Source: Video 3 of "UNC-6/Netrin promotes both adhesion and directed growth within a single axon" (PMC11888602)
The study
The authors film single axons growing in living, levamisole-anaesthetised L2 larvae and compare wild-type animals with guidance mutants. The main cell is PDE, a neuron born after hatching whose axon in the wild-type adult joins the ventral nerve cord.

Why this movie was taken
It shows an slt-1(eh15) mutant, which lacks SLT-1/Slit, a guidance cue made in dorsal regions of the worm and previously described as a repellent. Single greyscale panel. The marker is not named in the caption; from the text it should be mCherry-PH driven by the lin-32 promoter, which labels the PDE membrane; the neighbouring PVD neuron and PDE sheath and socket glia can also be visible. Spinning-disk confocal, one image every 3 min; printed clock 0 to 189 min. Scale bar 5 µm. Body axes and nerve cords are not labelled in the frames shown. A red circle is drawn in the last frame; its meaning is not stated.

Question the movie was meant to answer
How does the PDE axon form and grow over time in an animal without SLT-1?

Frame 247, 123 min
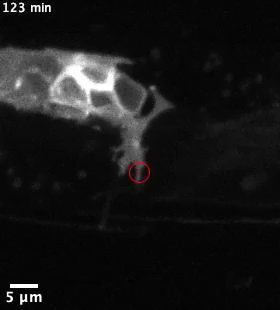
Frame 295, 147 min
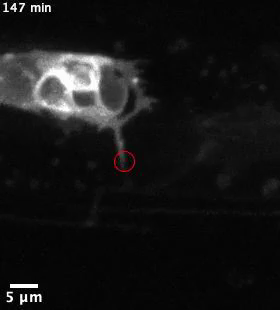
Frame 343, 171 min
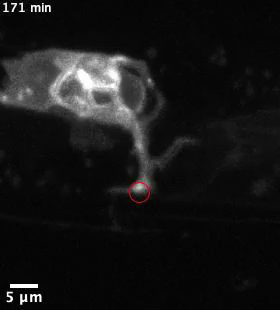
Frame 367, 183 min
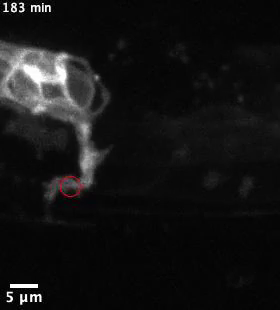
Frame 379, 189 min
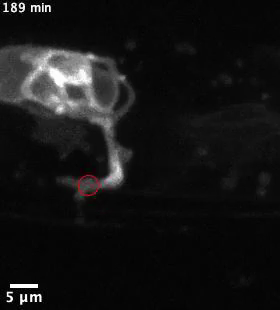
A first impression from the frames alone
The new axon repeats the dog-leg of a neurite present from the first frame. Seen: at 0 min a faint process already runs ventrally, steps along the body axis, then turns ventrally to the cord-like fibre. The axon lies over its upper stretch, reaches the bend near 135 min, backs up, returns by 165 to 171, then turns the same way along the same jog by 177 to 189. A finger passes the neurite's ventral turn, so the neurite is not a complete guide. Inference: either an older axon guides PDE's first path by adhesion, or both read one lateral substrate such as a muscle or epidermal border. If it is a pioneer, it could buffer loss of SLT-1 and help explain a weak mutant defect.

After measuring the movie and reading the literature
New axon retraces an older nerve fibre's bend
In one worm lacking the guidance cue Slit, a newly forming axon lies close to the bent path of a faint nerve fibre that was there before it, but such axons stop and turn at this depth anyway, and whether the older fibre guides it was not tested.

The deciding tests, removing the older axon, labelling its owner and separating layers in depth, cannot be run on this movie. What follows is a confirmed superposition in one animal, with an untested cause.

From the first frame a faint process descends from the cell cluster, bends, steps along the body axis for about 5 µm and descends again to the cord. It is there before the PDE axon forms. With frames aligned on its lower leg, the axon lies within 1 µm of its upper stretch in 17 of 25 measurable time points. In the other 8 it is 1.2-2.3 µm off, with single rows up to 3.8 µm; four of these are late, when alignment is weak, but 102 and 138-144 min are not. The axon's corner and leftward run match the older bend and jog. The first reader missed an earlier approach: a ventral branch nearly reached the bend at 105 min and withdrew by 111-114 min, uncovering the older neurite. There were thus three approaches.

The source paper's main finding is that PDE halts at the ventral sublateral cord, spreads along it and then sends a ventral branch, with similar stops in PVM and other ventrally growing axons. Its Fig. 3A uses this animal and draws the sublateral line at the jog. In Video 1 the wild-type axon spreads at this depth with no older ventral neurite visible, at first mostly to one side. The depth, the turn and even a one-sided start are therefore ordinary. What remains is the match in body-axis position and in side. Both processes leave the same corner of the cluster, and a left/right choice in one animal is weak evidence. The axon also first explored posteriorly, twice withdrew along the older line, and sent a finger beyond its second turn.

The owner may be PVM: the older process enters the ventral corner of a dim round cell already present when its neighbours divide. That is inference.

The neurite is visible in Fig. 3A but unmentioned, and the text calls PDE a pioneer with PVD as its follower. My searches found no report of PDE following an earlier axon, though axons following older ones are familiar. None of the 6 animals in the five other movies shows a complete older neurite, so the copying cannot be tested for repetition. The proposed buffering of SLT-1 loss is unsupported.

I judge a shared sublateral and epidermal substrate most likely (64%) and contact guidance possible (28%). The practical value is a caution: a PDE axon can grow over a pre-existing one, and a left-right comparison or removal of PVM would test whether that matters.

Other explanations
1. Older axon guides PDE by contact (about 28%). For: 17 of 25 time points within 1 µm, three approaches down the same line, same side of turn, brief extension down the older leg at 183 min. Against: n=1; 8 of 25 time points 1.2-2.3 µm off, rows up to 3.8 µm; outgrowth is posterior for much of 57-117 min; two retractions along the line; it overshoots the second turn; axons in other movies reach this depth with no visible guide.
2. Chance or 2D overlap on different layers (about 7%). For: projection only; both leave the same corner of the cluster, so the upper stretch starts close; depth is stereotyped, leaving mainly launch position and one left/right choice as independent matches. Against: repeated return to the same column.
3. Artefact: splice, bleed-through or the axon's own earlier track (about 1%). Against: present from frame 1, before PDE forms, seen uncovered after the retraction at 111 min, and moving with the tissue through drift.
The clause that this buffers loss of SLT-1 has no support: no ablation, no outcome compared.

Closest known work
Nearest, opened: PMC11888602 (the source): same sublateral stop-and-turn for PDE, PVM, HSN, AVM and PQR, and PVD following PDE. What is left as new: an older ventral neurite already lying on the PDE route in this animal, while the text treats PDE as a pioneer.
PMC11760026 (passages opened): PVM/AVM ventral guidance depends on UNC-6; returned passages describe no PDE-on-PVM following.
PMC3680500 (passages opened): SAX-3/Robo in PDE axon guidance and outgrowth; no PVM or follower passage found.
PMC5982818, PMC4198195 (search openings only): SAX-3 in axon guidance.
Pioneer-follower guidance in general: PMC13753874, PMC9905486 (search openings only). Seven searches found no paper on PDE following an older axon; search covers open titles and abstracts only, so classical anatomy may already hold it.

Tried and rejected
Whole-template registration after 171 min (NCC 0.43-0.56, jumps over 100 px) was replaced by a lower-leg template; 189 min still failed and is excluded. One automatic leg position (frame 97) was wrong and not used. Early frames of five movies were brightened for older neurites; none complete. No chance probability was computed, because depth and launch corner are not independent. My first draft used one-sided turning as evidence for contact; wild type is also mostly one-sided at first, so I lowered that reading from 0.32 to 0.28. It also gave 2.3 µm as the worst offset; that is the worst median, and single rows reach 3.8 µm.

